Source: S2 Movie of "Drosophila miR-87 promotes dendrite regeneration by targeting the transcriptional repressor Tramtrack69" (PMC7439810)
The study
Class IV dendrite arborization (C4da) neurons of Drosophila lose their larval dendrites during metamorphosis and later grow adult ones. The authors use knockout, overexpression and live imaging to ask whether microRNAs act in this process.

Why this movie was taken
It is the mutant half of a pair; S1 Movie shows a wild-type control neuron. The animal is homozygous for a miR-87 knockout and carries ppk-GFP, a reporter that labels C4da neurons. It was imaged live by confocal microscopy. Single panel, one channel, apparently in inverted grey, so dark means more GFP. Recording starts at 24 hr APF (after pupa formation), about when larval dendrite pruning is complete. The printed clock runs from 0 to 10 h 40 min, with 129 frames, so about 5 min apart. No scale bar is shown, and no structures are labelled. The genotype comes from the caption and file order; nothing in the frames confirms it.

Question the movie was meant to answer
How do the processes of a C4da neuron without miR-87 behave over the hours after 24 hr APF?

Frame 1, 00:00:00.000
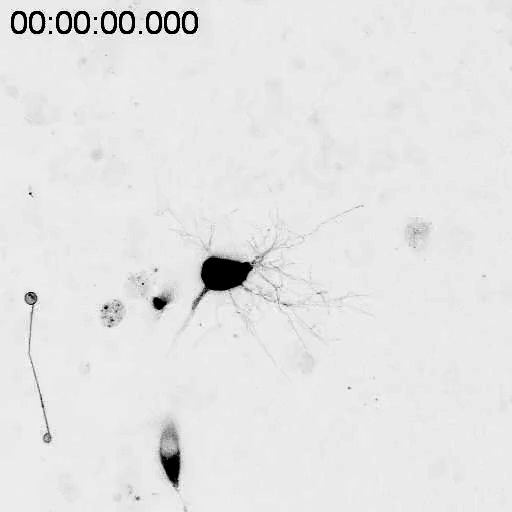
This is a C4da sensory neuron, a nociceptor whose dendrites spread beneath the larval epidermis. In other work, ecdysone makes these neurons sever their larval dendrites early in pupal life while the soma and axon survive; phagocytes and epidermal cells clear the debris, and the same cell then grows an adult arbor, starting at about 24 hr APF (PMC4237277). Building it takes cytoskeletal assembly, membrane supply and a changed gene programme. MicroRNAs repress target mRNAs, so losing miR-87 could leave an unwanted protein in place at this switch. The movie tests whether such a neuron can extend and keep new processes.

The neuron has survived pruning: its soma is filled with ppk-GFP, and no long larval-type arbor remains. It is not bare, though. Fine, branched processes leave several points on the soma, mostly on the side opposite the axon, the longest reaching about two and a half soma lengths. They are probably early regrowth, but one frame cannot exclude larval remnants. The stouter, unbranched process leaving the opposite side is probably the axon, fading as it dives out of focus. Nearby rounded bodies speckled with signal may be phagocytes holding neuronal debris. The elongated labelled cell below, with a thin tail at its far pole, may be another neuron, but its identity is uncertain.

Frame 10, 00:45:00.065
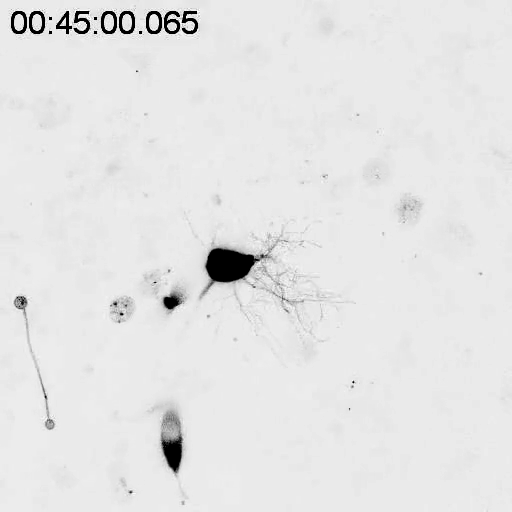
The neuron is remodelling its fine processes rather than expanding: over 45 minutes it gains no reach and loses some. The longest process draws back steadily toward the soma, from about two and a half soma lengths to half of that by 30 minutes, leaving a shorter, branched tuft there. The branched processes on the axon side thin to little more than one slender shoot. The opposite fan also reaches a little less far, but its inner part looks more densely branched.

Such exploratory turnover is probably actin-driven, with tips extending and collapsing unless microtubules enter and stabilise them. The branches stay attached and shorten without breaking into beads, which favours live processes over degenerating larval remnants. Retraction this early is not by itself a miR-87 defect, since normal growing dendrites also lose branches.

The presumed axon shows a shorter visible stretch, but the tissue is drifting, so focus is likelier than retraction. The speckled bodies keep their positions near the soma, with no visible uptake of new debris.

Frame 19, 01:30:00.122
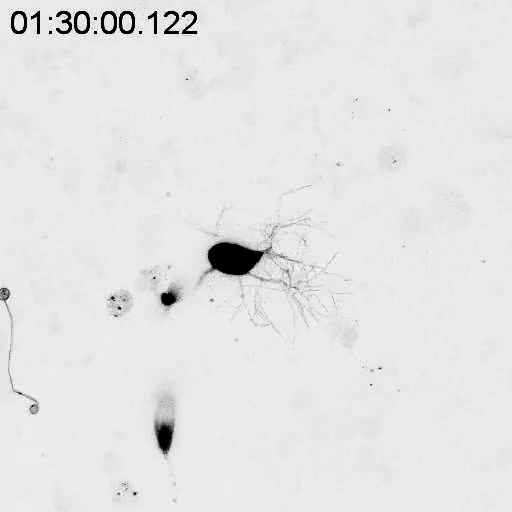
The neuron keeps rebuilding its arbor without enlarging its territory: growth does occur, but part of it is lost again within minutes. Processes on the underside of the soma lengthen until about 1 h 15 min to 1 h 20 min, one reaching well beyond its neighbours, then this long reach is gone by 1 h 30 min. Meanwhile a slender branch pushes out from the upper part of the fan. On the axon side the single shoot gives way first to a thin process about a soma length long, at 1 h 10 min, and then to shorter branches. So this cell can still initiate and extend processes; what remains open is whether it can keep them. Failure of microtubules to consolidate new branches is one possible reason, but the movie does not show microtubules.

A few branches near the soma persist through the turnover and may be becoming primary dendrites.

A faint rounded body near the branch tips moves away from the neuron by more than the tissue drift, so it may be a motile phagocyte. The speckled bodies beside the axon stay put.

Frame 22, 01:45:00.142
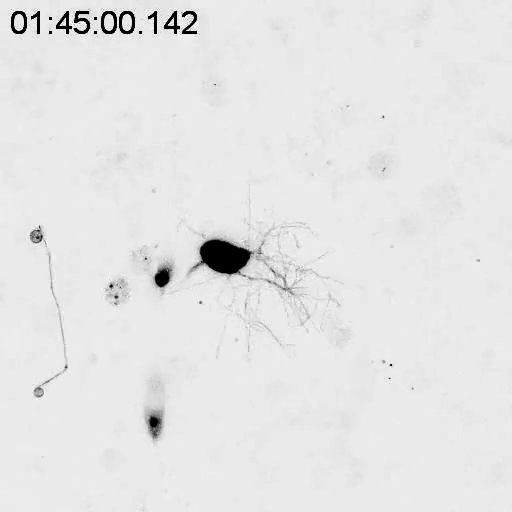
The neuron turns to outgrowth on its underside, and this is fast. A thin process that is only a short stub at 1 h 40 min stretches by 1 h 45 min past the axon side, about a soma length in one frame interval. Nearby, two fine, nearly straight processes lengthen away from the soma, regaining some of the reach lost by 1 h 30 min. On the upper side the balance differs: the slender branch seen earlier is gone within 5 minutes, and a straight new one stands near the base of the fan by the end. Such thin, straight, rapid extensions are probably actin-driven exploration, so they do not yet show lasting growth. The thicker trunks at the fan's base persist.

A speckled body far from the neuron leaves the field against the tissue drift, supporting a motile phagocyte. Near the axon side, two rounded bodies joined by a thread move apart as the thread lengthens; they may be a migrating cell and its tether, but their identity is uncertain. The elongated labelled cell dims, probably through focus.

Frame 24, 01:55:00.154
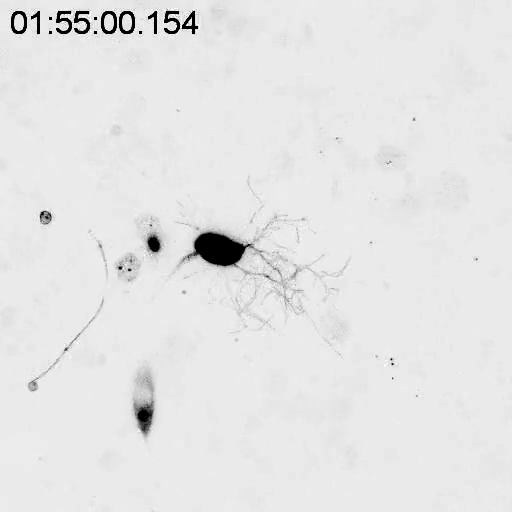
The neuron swaps one set of exploratory branches for another. The two straight underside processes are gone by 1 h 50 min, and the axon-side process, still present then, is largely lost by 1 h 55 min, so none of that rapid outgrowth lasts. Meanwhile the far side of the fan sends out a new fine process about a soma length beyond its neighbours within 5 minutes, then draws part of it back. The straight upper process lengthens slightly, then shortens and kinks; it survives, perhaps without stiff support. The basal trunks persist, so instability is concentrated in the thin branches. In wild-type C4da neurons too, most early neurites at this stage are transient (PMC4237277), so this is not yet a defect.

The strongly labelled body and its speckled neighbours, steady until about 1 h 35 min, continue a shared shift relative to the soma, while the elongated cell keeps pace with the neuron. They may be phagocytes moving in another layer. The thread bows toward the neuron and no longer visibly joins the upper rounded body; it may have broken or left focus.

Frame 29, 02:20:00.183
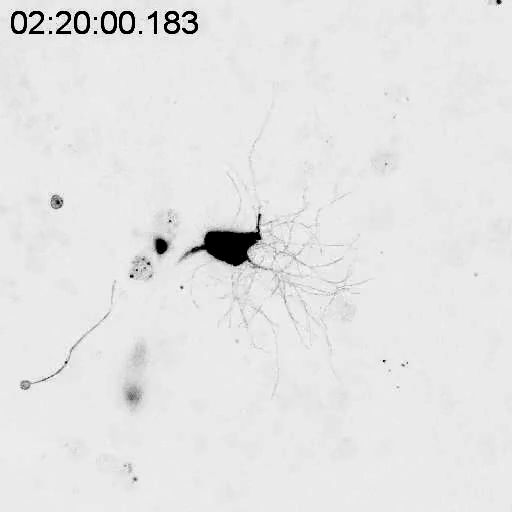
The neuron shifts from swapping branches to net expansion, sending out many thin, nearly straight processes on several sides at once. Growth accelerates after 2 h 05 min: an upper process lengthens by 2 h 15 min to nearly three soma lengths and keeps that reach at 2 h 20 min, while an underside process extends about as far. Turnover continues, since an axon-side shoot present at 2 h 05 min is gone 5 minutes later and a far-reaching fan branch shortens after 2 h 15 min. So this cell can enlarge its arbor; how long the gain lasts is still open.

The soma becomes more angular, and a short, stout projection stands at the fan's base, perhaps cytoplasm entering a primary dendrite. The basal trunks I called persistent no longer stand out among the fine branches, so they were probably not yet consolidated. A focus shift, suggested by the blurring elongated cell, may contribute.

The thread loses its upper end and kinks while staying joined to its lower body, as expected if that attachment failed and tension fell.

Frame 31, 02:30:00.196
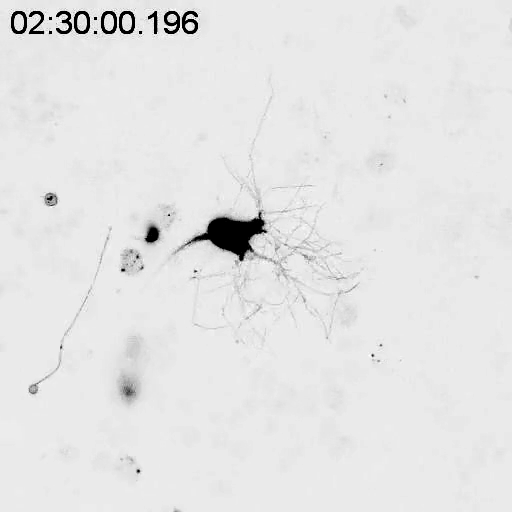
The neuron holds its new reach on one side and loses it on another, so the expansion lasts only in part. The long upper process survives, still about two and a half soma lengths out, and by 2 h 25 min a branched companion stands beside it. The two longest underside processes fare worse: one is gone within 5 minutes and the other shortens. An axon-side process replaces some of this loss, then bends sharply by 2 h 30 min, as expected of a thin, flexible, probably actin-based process that follows or catches on its surroundings.

The stout basal projection shrinks to a nub while blunt lobes form on the soma, one on the underside. Cytoplasm may be shifting between branch bases, so that projection was not yet a growing primary dendrite.

The axon's longer visible stretch fits the focus explanation. The kinked thread straightens and extends at its free end, which weakens my slack-tether reading: it may be a growing process or one re-entering focus.

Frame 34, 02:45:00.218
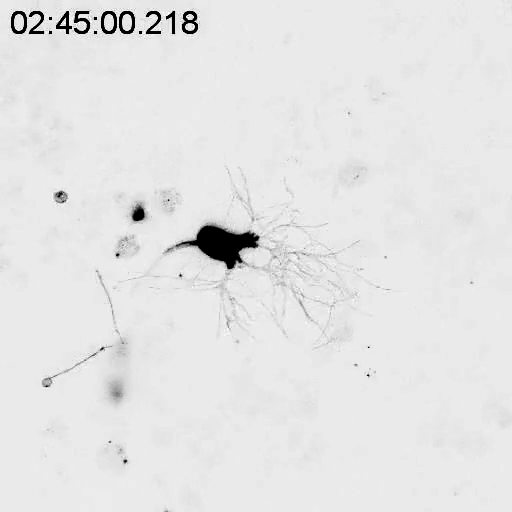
The neuron shifts its reach from one side to another: it gives up its longest upper process while extending new ones alongside the axon. The upper process survives at 2 h 35 min, then loses about half its length in 5 minutes and is down to about a soma length by 2 h 45 min, so some 20 minutes at full reach did not protect it. An underside process reaches far out at 2 h 35 min and also shortens. On the axon side, the sharply bent process disappears, and two nearly parallel processes extend about two soma lengths. Growth capacity is thus intact, while durability remains poor in thin branches, perhaps because few gain microtubules.

The lobes on the soma, in contrast, persist and subdivide into short stubs at the branch bases, possibly precursors of primary dendrites.

The thread folds sharply, and its dark bead passes from the bend onto the lower limb while total length changes little. A flexible strand being pushed or pulled fits this better than my suggested growing process. The nearby speckled bodies shift together relative to the soma, mostly in the last 5 minutes, supporting a separate layer.

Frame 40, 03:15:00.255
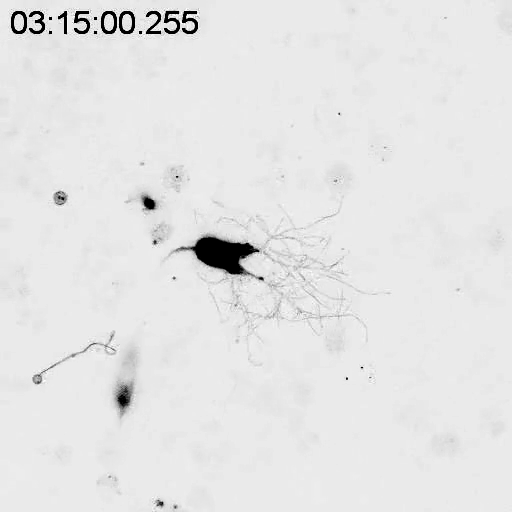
The neuron pushes one base of its arbor out as a stout process while its thin branches keep failing. Between 2 h 55 min and 3 h 00 min the underside lobe of the soma becomes a thick, strongly GFP-filled projection toward the fan, roughly half a soma length long. It persists to 3 h 15 min, though by then it is thinner and ends in a small bead. Cytoplasm has probably flowed into a branch base, perhaps with microtubules, making this the best candidate so far for a primary dendrite; an earlier stout projection shrank, so its fate is open.

The two parallel axon-side processes fold back and are gone by 2 h 55 min. By then an underside process reaches more than three soma lengths; it holds that reach at 3 h 00 min, then draws back over the next 10 minutes to about two. More than four fifths of the visible process length now lies in the sector opposite the axon.

The free strand bends repeatedly and finally curls into a loop near its free end, supporting a flexible strand. The strongly labelled body and its speckled neighbour shift together again after 3 h 10 min.

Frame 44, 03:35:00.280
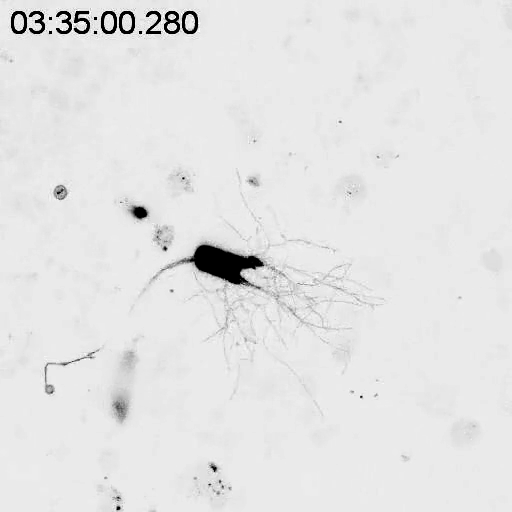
The neuron again sends long thin processes out on its upper side and underside, but little of this goes toward the axon: about nine tenths of the process length still lies on the half opposite it. One underside process starts extending by 3 h 20 min, and by 3 h 25 min several run outward, the longest about three soma lengths. An upper process climbs quickly, bends at its tip at 3 h 30 min and has drawn partly back 5 minutes later. Underside reach lasts longer, with two long processes still present at 3 h 35 min, though I cannot be sure each is the same branch throughout. Exploratory growth thus remains vigorous, with some reach lost within one or two frames.

The stout underside projection survives; its end bead is gone, and it now tapers into fine branches. With the blunt upper lobe it forms a two-pronged base, strengthening the case for early primary dendrites without proving it.

The longer visible axon again fits focus. The free strand's loop unfolds, and a sharp bend forms near its attached body. A granule-filled body, probably a phagocyte, enters the field and moves steadily toward the neuron against the drift.

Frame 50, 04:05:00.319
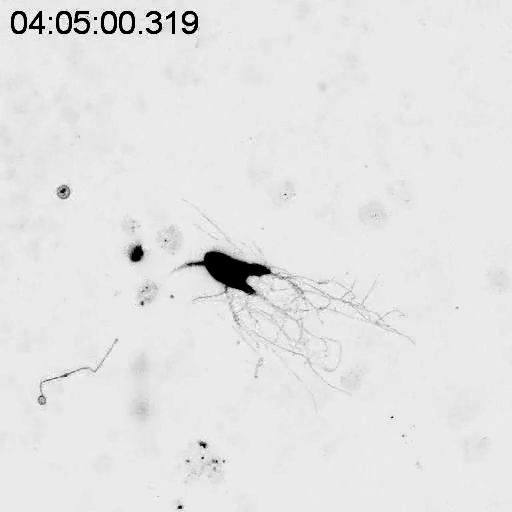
The neuron concentrates its outgrowth opposite the axon, turning a broad fan into a sparser, more directional arbor. Its soma tapers into the two-pronged base: the blunt upper lobe becomes a clear prong, while the underside prong broadens and persists. By 4 h 00 min, branches aligned with the upper prong form a better-labelled bundle with side twigs, reaching about two and a half soma lengths. Cytoplasm and perhaps microtubules may be entering selected branches, which strengthens the case for early primary dendrites, but the bundle has lasted only a few frames.

Exploration continues elsewhere. A long straight process on the upper side of the fan appears by 3 h 45 min and shortens after 3 h 50 min. Another arcs back past the soma toward the axon side, then loses reach from 4 h 00 min. A short piece beneath the fan looks detached, through severing or an out-of-focus link.

The strongly labelled body and its speckled neighbours move together, fastest between 3 h 45 min and 3 h 55 min; the nearest passes the axon's line without visibly displacing it, again supporting a separate layer.

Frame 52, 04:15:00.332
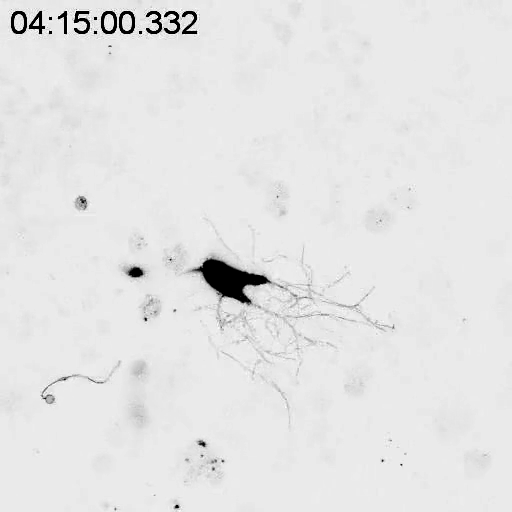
The neuron holds its main direction of outgrowth while its side branches turn over. The branches aligned with the upper prong persist in both new frames, although their reach falls from about two and a half soma lengths to just over two. By 4 h 15 min they resolve into fewer, clearer processes with forked tips, and a long branch from the underside prong runs out beside them. This survival, with both prongs intact, modestly strengthens the case for early primary dendrites, probably with microtubule support at their bases but still exploratory tips.

Elsewhere, the axon-side branch fades to almost nothing, the upper pair is reduced to one shorter process, and an upright process appears nearby. Underneath, the outermost long process is replaced or reshaped into a curved one of similar reach.

The apparently detached piece is probably an attached tip: at 4 h 10 min a continuous branch reaches the same place. The granule-filled body keeps approaching the neuron, while the strand's sharp bend near its attached body relaxes into a curve, again showing flexibility.

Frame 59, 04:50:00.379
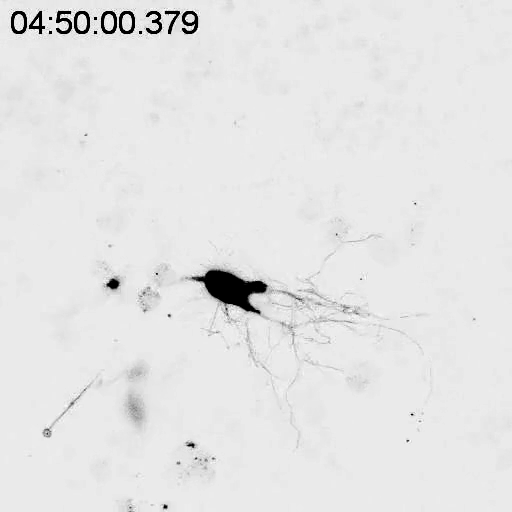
The neuron now keeps some long branches for longer while its shortest-lived ones still fail. From the upper side of the fan, a thin process grows after 4 h 15 min and reaches far out beside a pale speckled body by 4 h 30 min; similar reach is still there at 4 h 45 min and shortens by 4 h 50 min. Two fine processes rising from the soma, by contrast, are present at 4 h 30 min and have collapsed to a kinked tuft by 4 h 40 min. By 4 h 45 min, a long, curving branch aligned with the underside prong spans over three soma lengths. Both prongs persist, further supporting early primary dendrites, although GFP-rich cytoplasm fills a branch base beyond the upper prong only briefly, at 4 h 25 min.

The strongly labelled body and its neighbours shift away, then partly back, suggesting passive movement of their layer. The granule-filled body stays in view and creeps a little nearer, without visible contact. The small rounded body that once held the strand's upper end disappears after 4 h 35 min, by leaving focus or moving off. The strand is nearly straight at 4 h 50 min, with a faint continuation toward the elongated cell, so its "free" end may still be tethered out of focus.

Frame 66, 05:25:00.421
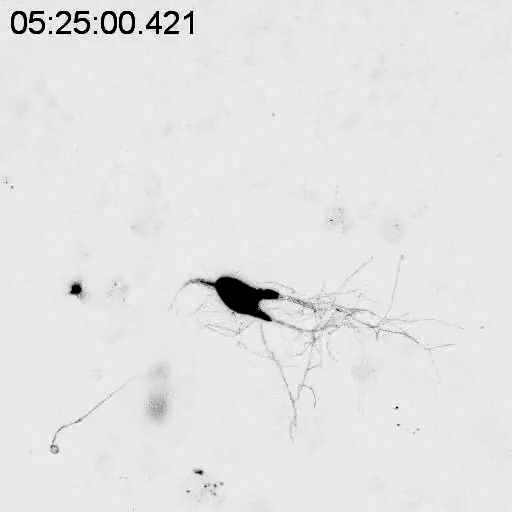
The neuron strengthens its two-pronged base while its thin branches still come and go. By 4 h 55 min GFP-rich cytoplasm fills the branch beyond the underside prong, making a stout rod more than half a soma length long. By 5 h 10 min this filling has mostly withdrawn, but a broad, tapering prong remains. Such pulses probably reflect cytoplasm entering a favoured branch before its shaft is stably supported. Both prongs have now lasted over an hour, strengthening the case for primary dendrites.

The long curving branch shortens from its tip after 5 h 00 min, then regrows along the same course by 5 h 20 min, so only its outer part is unstable; by 5 h 25 min its thicker inner part carries a fork. The process near the pale speckled body collapses within 10 minutes; straight new ones later rise from the fan. Underneath, reach peaks at 5 h 10 min to 5 h 15 min and then shortens.

The axon's longer, curved visible stretch again fits focus. The strand now runs visibly toward the elongated cell, supporting a tether. The strongly labelled body moves farther from the soma, again consistent with a separate layer.

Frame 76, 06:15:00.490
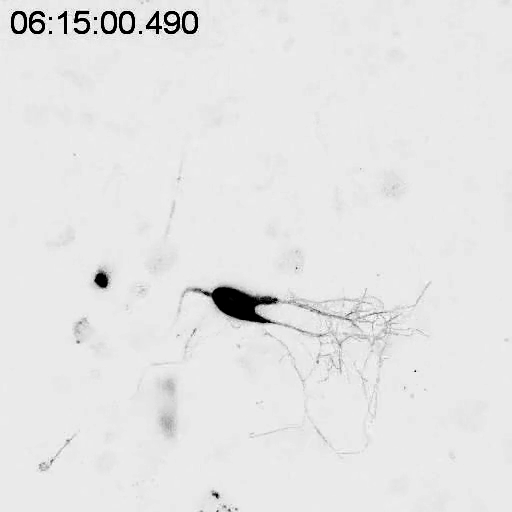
The neuron is resolving its arbor into two main stems: both prongs persist, now about two hours after they became clear, and by 6 h 15 min each continues into a smooth, better-labelled shaft with few side twigs close to the soma. Fine branches crowd farther out, having thickened into a dense tangle between 5 h 40 min and 6 h 05 min. This is the strongest evidence yet for primary dendrites, probably with microtubules in the shafts and actin-driven exploration beyond them.

The outer reach still turns over. A very long process opposite the axon is present at 6 h 00 min and gone 5 minutes later, whereas tall upright processes on the fan last longer before disappearing by 6 h 15 min. After 6 h 05 min, two underside branches curve toward each other, perhaps touching or only overlapping.

The strand's visible length falls sharply after 5 h 35 min and folds near its attached body, so release or defocus are both possible. Detached-looking threads near the axon have uncertain origin. The strongly labelled body moves away until 5 h 50 min, then returns.

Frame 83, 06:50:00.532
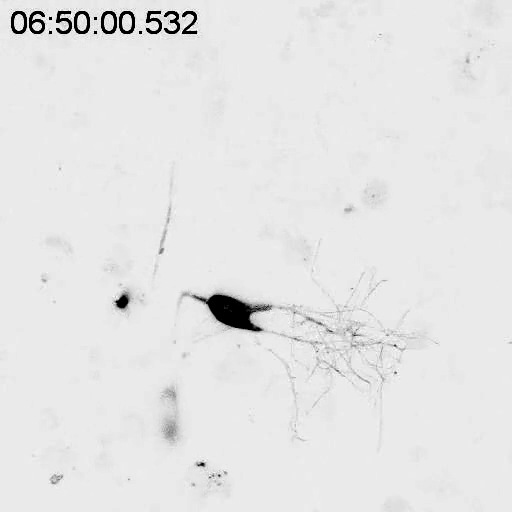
The neuron keeps its two main stems and piles exploratory branches onto their far parts, rather than gaining reach. Both prongs and the shafts beyond them last the full 35 minutes, further supporting primary dendrites, though the upper prong's GFP filling becomes thinner and streakier from 6 h 45 min. From 6 h 30 min, upright processes rise from the outer arbor, and by 6 h 50 min it is a dense crisscross, while the shafts near the soma stay sparsely branched. Tip growth and branching are probably concentrated there, on better supported stems.

The two underside branches that curved together did not form a lasting link: the loop opens by 6 h 25 min. The branch nearer the soma survives, shorter, while its partner is lost and a straight process later stands nearby.

The strand curls, shortens and is gone by 6 h 40 min, leaving its rounded body; that body may have drawn it in after release, as a phagocyte could. Near the axon, a detached-looking thread shrinks to a dot by 6 h 25 min, as a collapsing fragment or retracting tip would.

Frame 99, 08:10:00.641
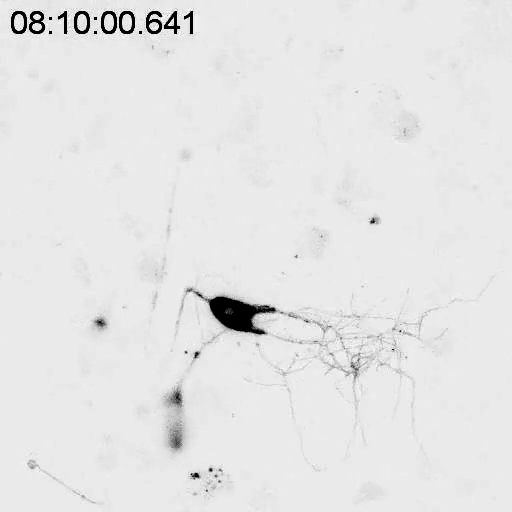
The neuron now keeps some long branches while its outer twigs still turn over. Both main stems last the whole 80 minutes. The upright crisscross largely collapses by 7 h 15 min. By 7 h 45 min a branch opposite the axon runs more than four soma lengths out, then kinks and draws back only slightly over the next 25 minutes. A long underside branch is seen throughout, changing course and gaining side twigs. Some branches are probably gaining microtubule support. By 8 h 10 min the tangle has opened around a dark node about two soma lengths away; a beaded branch runs down to it from the upper stem and a thinner one meets it from the underside stem, so it may be a new branching centre, though overlap is possible.

From 7 h 05 min a beaded process links the soma's underside with the elongated cell. The bead was faintly visible earlier, so focus may have revealed it; contact is unproven.

The lost strand reappears from its rounded body as a hook and straightens by 8 h 10 min. It was therefore coiled or withdrawn, not digested, which weakens my phagocyte reading.

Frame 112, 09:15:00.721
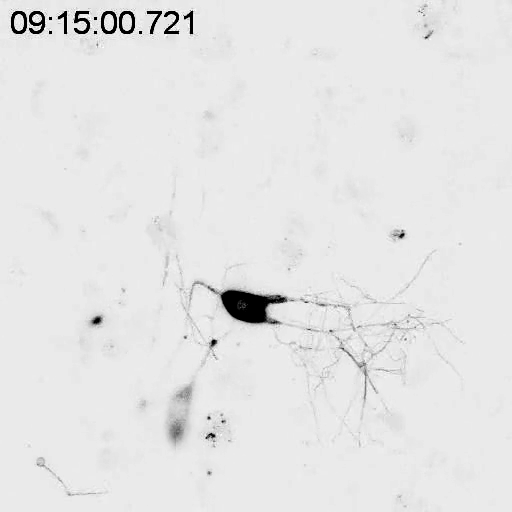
The neuron is turning part of its distal tangle into a clearer branching centre. Both stems persist, and the dark node seen at 8 h 10 min becomes a hub: by 9 h 15 min a thicker, straight segment joins it to the underside stem, a thinner branch still comes down from the upper stem, and straight branches radiate from it. This supports a real branching centre over mere overlap, probably with microtubules entering the favoured shafts.

Exploration continues beyond. The long branch kept opposite the axon since 7 h 45 min is lost by 8 h 35 min, so about 40 minutes of reach did not secure it. Beside it a new process rises from 8 h 20 min, gaining about a soma length in 5 minutes, holds a reach of more than four soma lengths until 8 h 50 min, then shortens. The long underside branch nearer the soma also loses reach, leaving finer branches.

The bead on the soma-to-elongated-cell process sends out new branches. One turns up alongside the axon by 8 h 30 min, another runs about two soma lengths away at 8 h 55 min, and the latter is largely lost in 10 minutes. So the beaded process is live and exploratory, although the cell that owns it is uncertain.

A granule-filled body moves up beside the elongated cell by more than the neuron drifts, as a phagocyte might.

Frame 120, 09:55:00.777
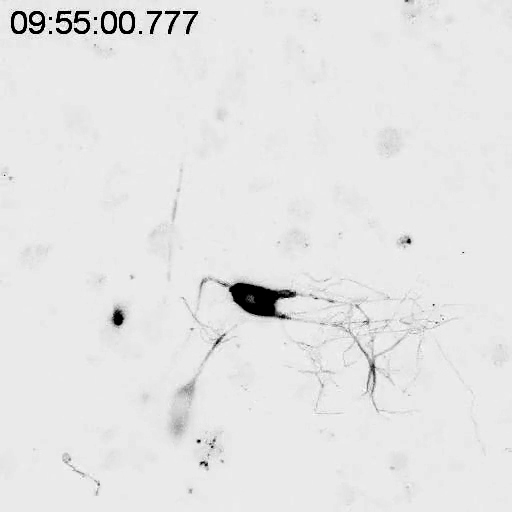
The neuron consolidates its distal branching centre while trimming the twigs around it. Both stems persist and converge on the hub: by 9 h 55 min it joins the underside stem through a smooth, continuous branch, a thinner, beaded branch still descends from the upper stem, and it carries a stout outer segment that ends in a bend. From about 9 h 35 min its GFP signal rises sharply while that of the stems near the soma does not. Most of the straight branches that radiated from it earlier are gone. This is what I would expect if microtubules and cytoplasm were entering a favoured path, though a shift in depth could add to the brightening. Beyond, the process rising opposite the axon loses its reach by 9 h 30 min, whereas a thin outermost branch extends by 9 h 40 min and remains long at 9 h 55 min.

The elongated cell now shows a stout process running continuously into the former bead, which becomes spindle-shaped with branches at its tip. The beaded process therefore probably belongs to that cell, perhaps another neuron, and the faint link to our soma may be only a side branch. Its long branch beside the axon collapses between 9 h 20 min and 9 h 30 min.

The granule-filled body stays nearby without visible uptake.

